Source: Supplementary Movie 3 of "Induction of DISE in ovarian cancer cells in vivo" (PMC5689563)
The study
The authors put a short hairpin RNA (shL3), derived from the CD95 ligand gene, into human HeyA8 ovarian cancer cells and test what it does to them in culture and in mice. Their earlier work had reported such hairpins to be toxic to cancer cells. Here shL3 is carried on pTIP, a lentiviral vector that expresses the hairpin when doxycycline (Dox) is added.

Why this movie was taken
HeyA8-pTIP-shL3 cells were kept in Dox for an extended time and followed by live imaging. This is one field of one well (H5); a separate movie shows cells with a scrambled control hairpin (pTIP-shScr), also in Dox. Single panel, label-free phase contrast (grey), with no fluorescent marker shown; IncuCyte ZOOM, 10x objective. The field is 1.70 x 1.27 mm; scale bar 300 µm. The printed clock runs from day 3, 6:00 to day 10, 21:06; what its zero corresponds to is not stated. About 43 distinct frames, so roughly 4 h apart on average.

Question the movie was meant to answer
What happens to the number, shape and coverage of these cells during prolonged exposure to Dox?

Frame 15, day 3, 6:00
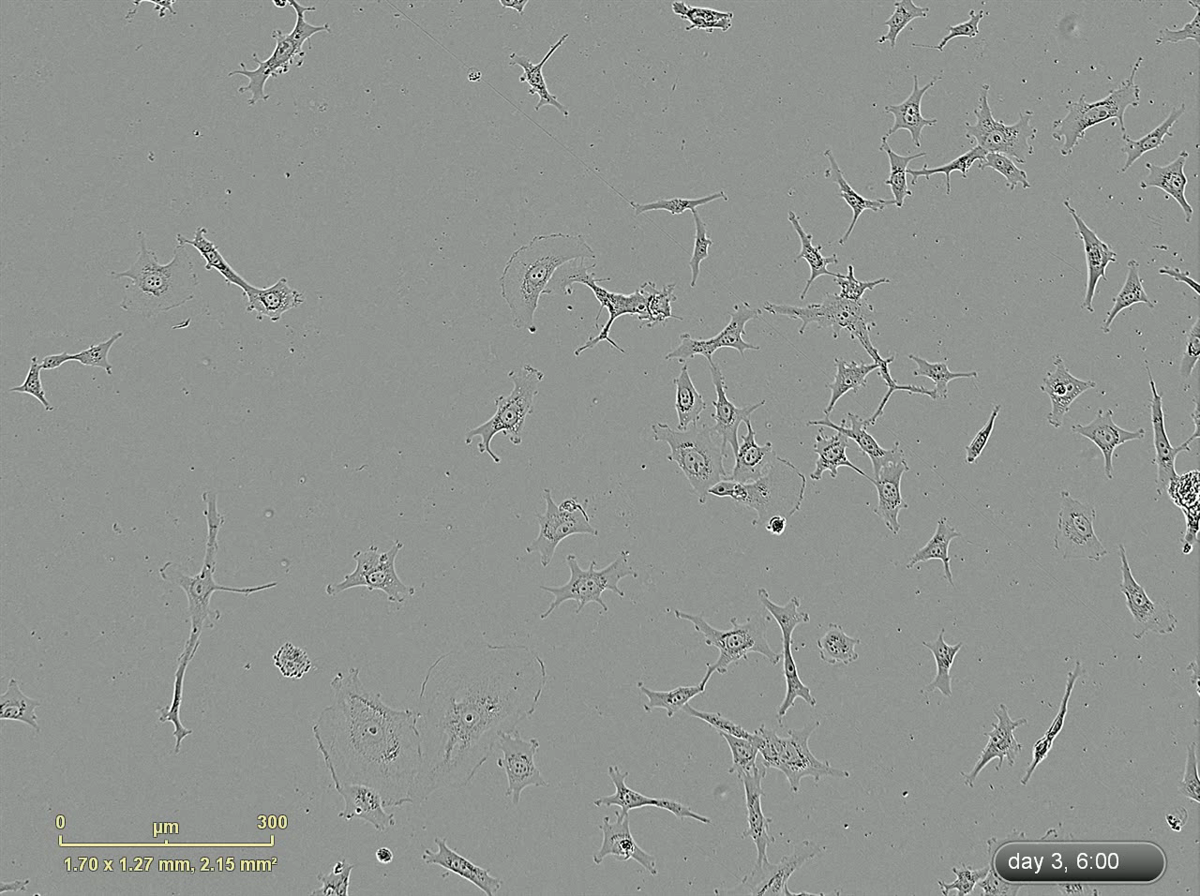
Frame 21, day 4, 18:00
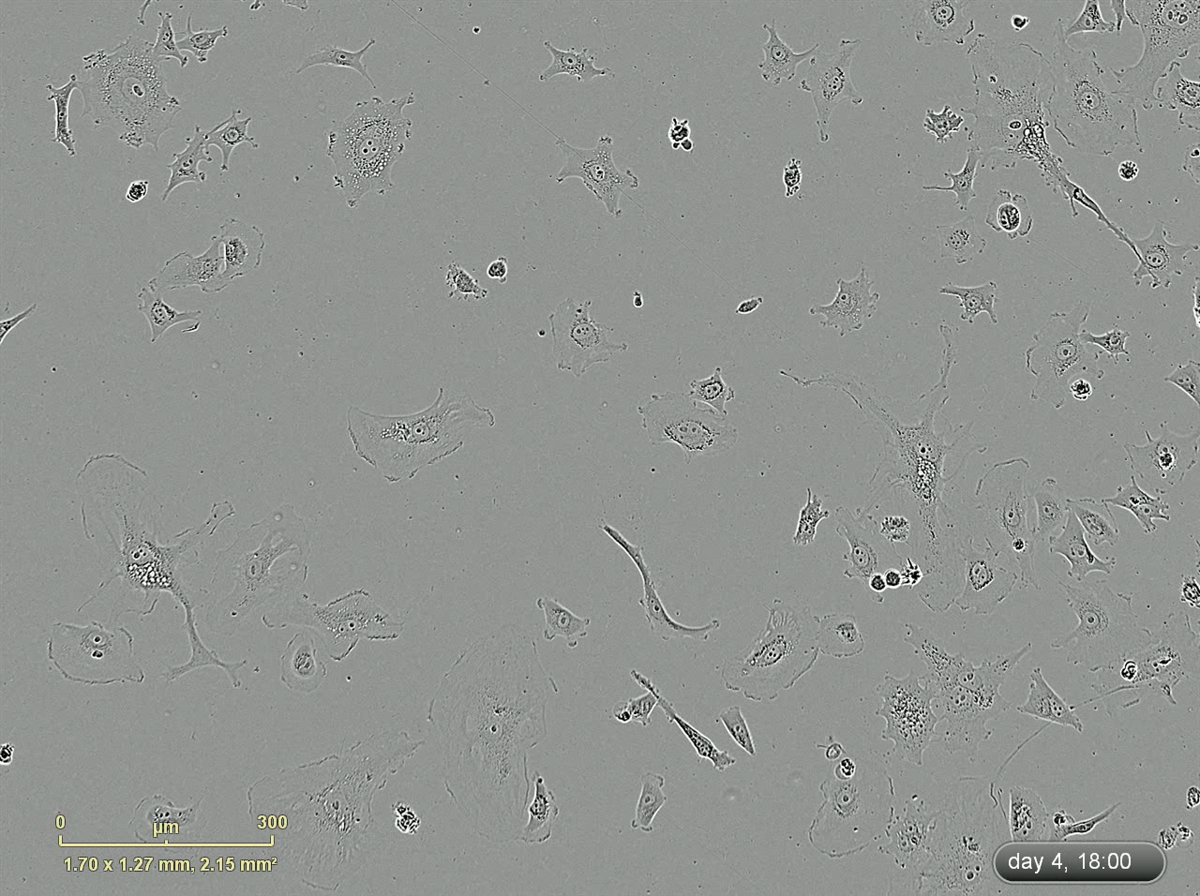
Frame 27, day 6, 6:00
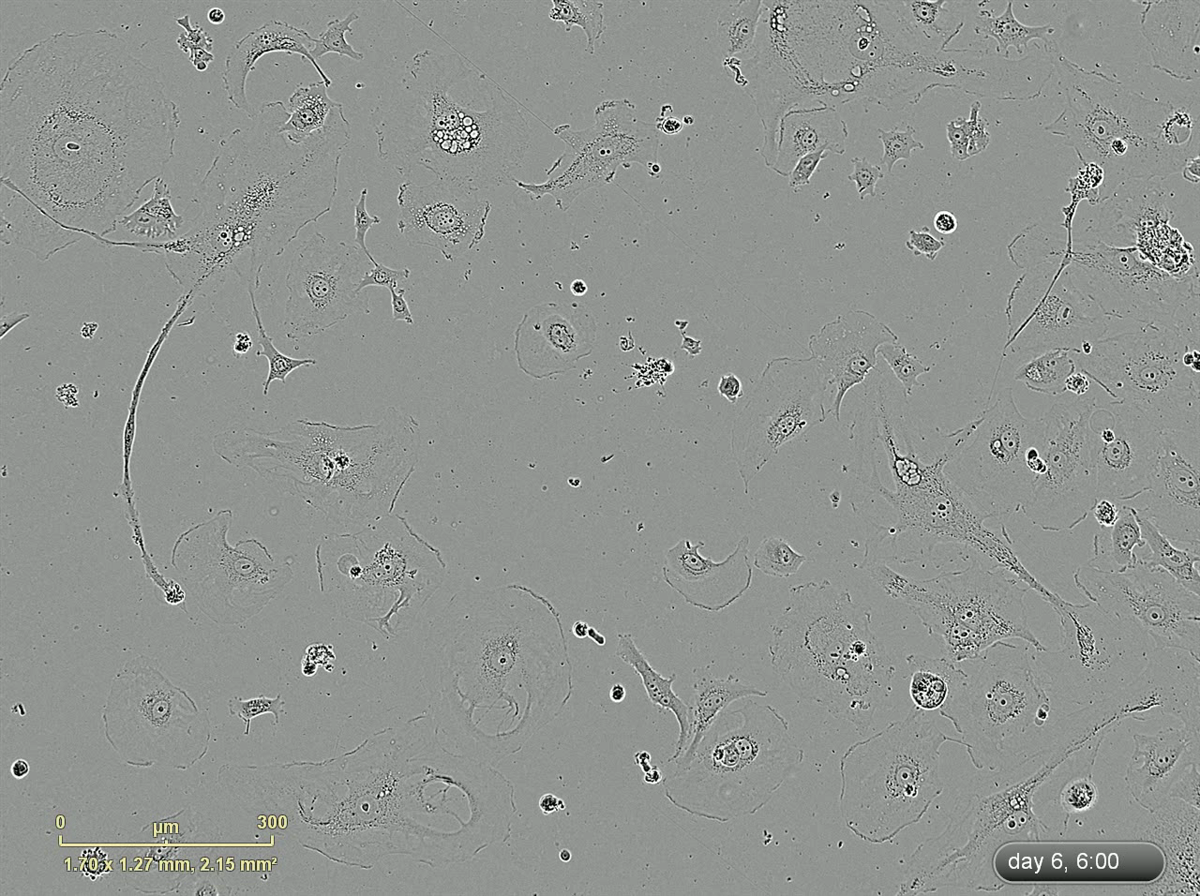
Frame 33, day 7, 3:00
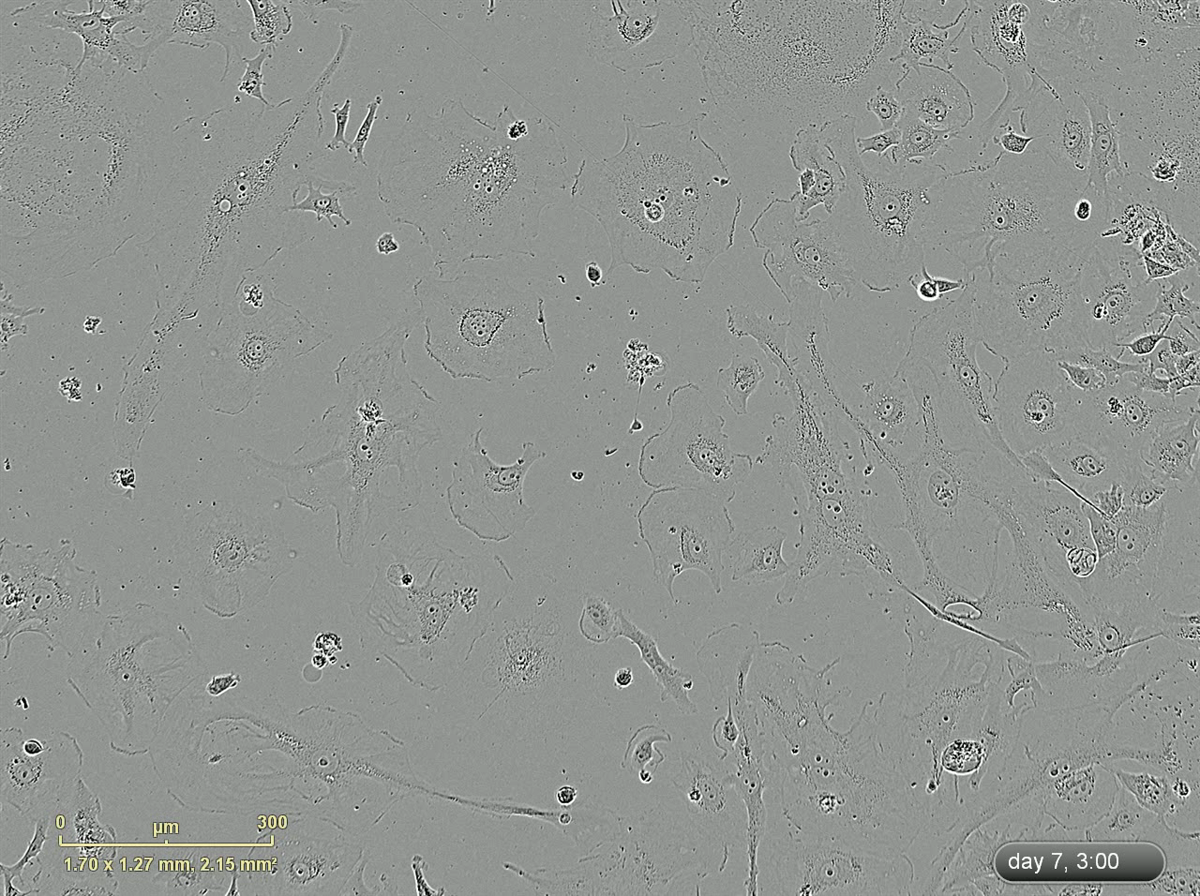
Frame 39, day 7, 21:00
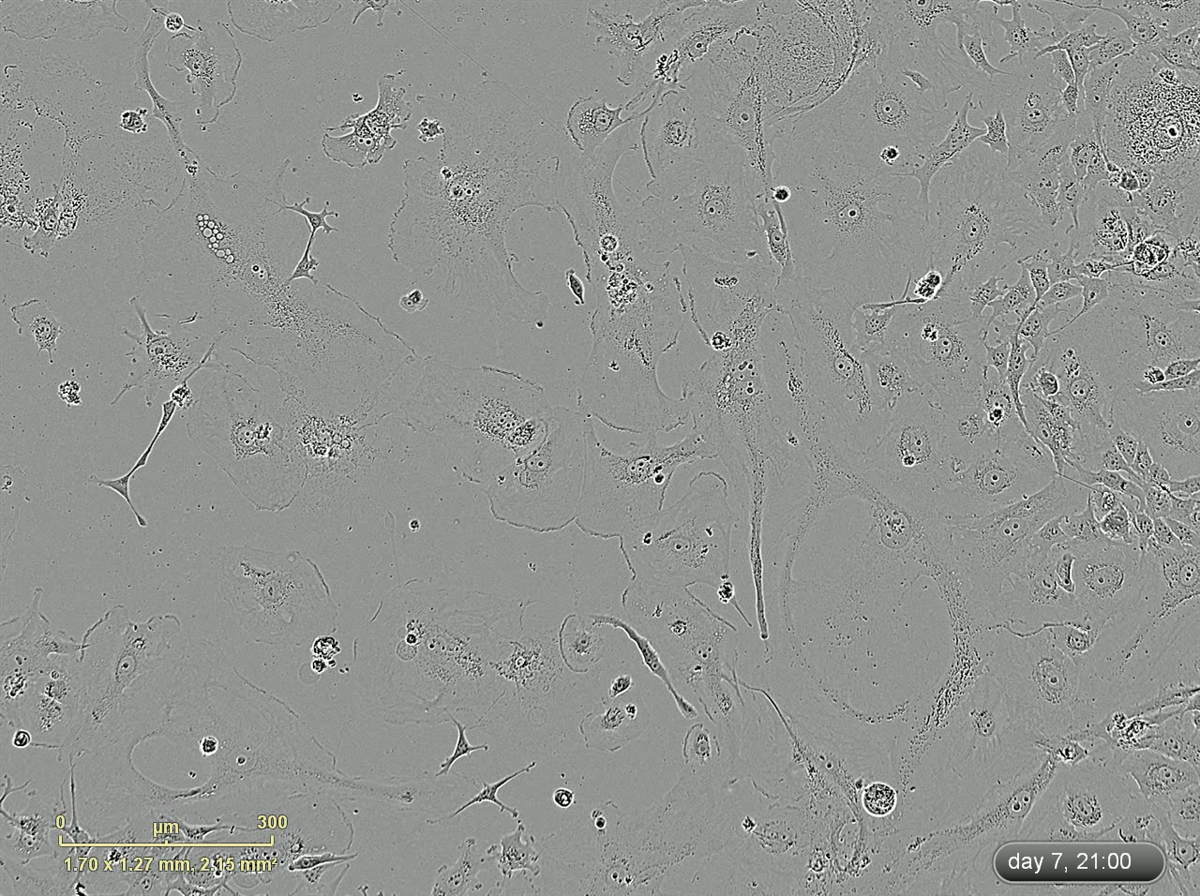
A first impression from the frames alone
Giant cells repeatedly carry a dense, cell-derived-looking round body on or in their sheets: possible engulfment of dying neighbours. Seen: many spreading cells have one compact dark round body, roughly 10-20 µm, next to the nucleus. One example is probably followable: a dark body beside a granular round body in frame 16 sits on a flat cell in frame 17, at that cell's edge in frame 18 and over its enlarged sheet in frame 19, while the granular body stays nearly in place. In frame 25 a giant has such a body almost at its centre, and similar pairings recur in frames 27-37. Known: stressed, senescent-like or polyploid tumour cells can engulf neighbours, and living cells can clear corpses. Inference: giants may take up dying neighbours, which would give them mass and make death look rarer than it is. The notes count these as free dying cells. Bodies merely stuck on top of the sheets fit equally well.

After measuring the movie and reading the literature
Flat cells carry dead-cell remains for days
In a dish of stressed ovarian cancer cells, three large flat cells that were followed kept what look like remains of dead neighbours with them for one and a half to two days or more; whether the remains lay on the cells or had been swallowed cannot be told from this movie.

The tests that would settle engulfment, namely z-sections, a partner label and an acid-sensitive dye, do not exist for this movie. Phase contrast in one plane, with hours between frames, cannot say whether a body is in a cell or on it. What can be said is that large flat cells keep compact bodies with them.

Three carriers were followed, chosen because they carried bodies, and all three kept them. All four measured bodies stayed within 70 µm of the carrier's nucleus, for 57 h in cell 1 and about 35 h in cells A and B. The attachment is loose. Only cell 1's dark body moves tightly with its nucleus (18 µm relative, against 71 µm nuclear, per step). B is intermediate, the ring in cell 1 is weak, and A's body shifts more against its nucleus (43 µm) than the nucleus moves (28 µm). The reader's claim that the granular body stays in place is wrong. Free debris seems stiller: a corpse moved 1-12 µm per step in frames 31-36 while B's body moved 17-60 µm. But the same corpse track had 8-26 µm steps earlier, so this control is weak.

Evidence on location is split. Two of four bodies have features of something outside: hair-like projections on cell 1's ring, and a clear balloon on B's body that lasts about 35 h and changes direction. Against that, cell 1's dark body lost about 36% of its dark-core area, A's body ended as coarse granules, and a body in the scrambled-hairpin control moved to the nucleus and looked fragmented. Those fit uptake and breakdown, or plain decay outside. I put surface carriage at about even odds, with engulfment close behind. The one candidate for swallowing a live cell (frames 25-28) is equally two overlapping cells.

Carriers were also seen by eye in Movie 2 (at least two) and the shScr control (one), but not in Movie 1 at low magnification. The behaviour is therefore not specific to shL3. Cells A and B were large and bare before they carried anything, which speaks against corpse-feeding as the source of their size; only these two were checked. That the bodies come from dying neighbours is inferred from their look.

The source paper's text, Figure 2 and supplement legends report growth, death and confluence only. The nearest opened work, PMC9632905, proves engulfment by senescent tumour cells; PMC6695441 shows dead-cell uptake is common. What remains new is the setting and the long carriage in three cells: a modest case of a known kind.

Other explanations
(1) Engulfment of dead neighbours by spread cells. For: the three 'against' items above, perinuclear resting place, and frame 27 at (731,753), a round object inside the perinuclear granule cloud. Against: hairs (1 of 4 bodies), persistent balloon (1 of 4), no size loss in B over about 35 h. Missing: any proof of inside. About 40% as the main explanation.
(2) Entosis or cannibalism of a live cell. One candidate, frames 25-28: an oval cell at a giant's edge, then a rounded body by its nucleus. Against: at frame 28 two nuclei and two bodies lie apart, so overlapping cells fit equally; identity is lost between frames. About 5%.
(3) Own vacuoles or autophagic material. Present in other cells; unlikely for bodies that appear between frames with a balloon attached. About 3%.
(4) Chance overlap with free debris. Disfavoured by retention within 70 µm of moving nuclei for 4 of 4 bodies, but the debris control is weak. About 2%.
(5) Uptake gives giants their mass. Against: 2 of 2 cells checked (A, B) were large and bare before carrying. Untested in others.

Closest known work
Nearest, opened in passages: PMC9632905, doxorubicin-senescent MCF-7 cells overtop, engulf and digest neighbours, with confocal z and pHrodo. Same: large stressed tumour cells acquiring neighbours. Differs: internalisation proven there, untested here; live prey; other line and trigger.
PMC6695441 (passages): uptake of heat-killed cells in 21 of 21 normal cell lines. Differs: endpoint assay, normal cells.
Not opened, search openings only: PMC10669708 (senescent cancer cells degrade neighbours in a vacuole), PMC5505699 (mitotic entosis).
PMC5655136 (DISE; word search): no passage on engulfment, cannibalism or giant cells.
Left as new: only the setting (HeyA8 on pTIP vectors with Dox, shL3 and shScr) and carriage for 35-57 h in 3 cells.

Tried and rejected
Field-wide detection with texture classes and template matching: of 839 detections 592 were classed 'on sheet' (random points 44%), but nuclei and granular cytoplasm are included. Matched steps: bare 33 of 69, median 8.5 µm; sheet 64 of 592, median 17.9 µm. The direction fits carriage, but most matches failed, so it is not used as evidence. Free-debris tracks in Movie 2 and a background spot lost lock. Cell B coordinates in a check were misread and re-read in a check. My first wording, that none of the bodies is digested and that chance overlap is excluded, was too strong and is withdrawn. Live engulfment at frames 25-28 is not accepted, because identity is not held.

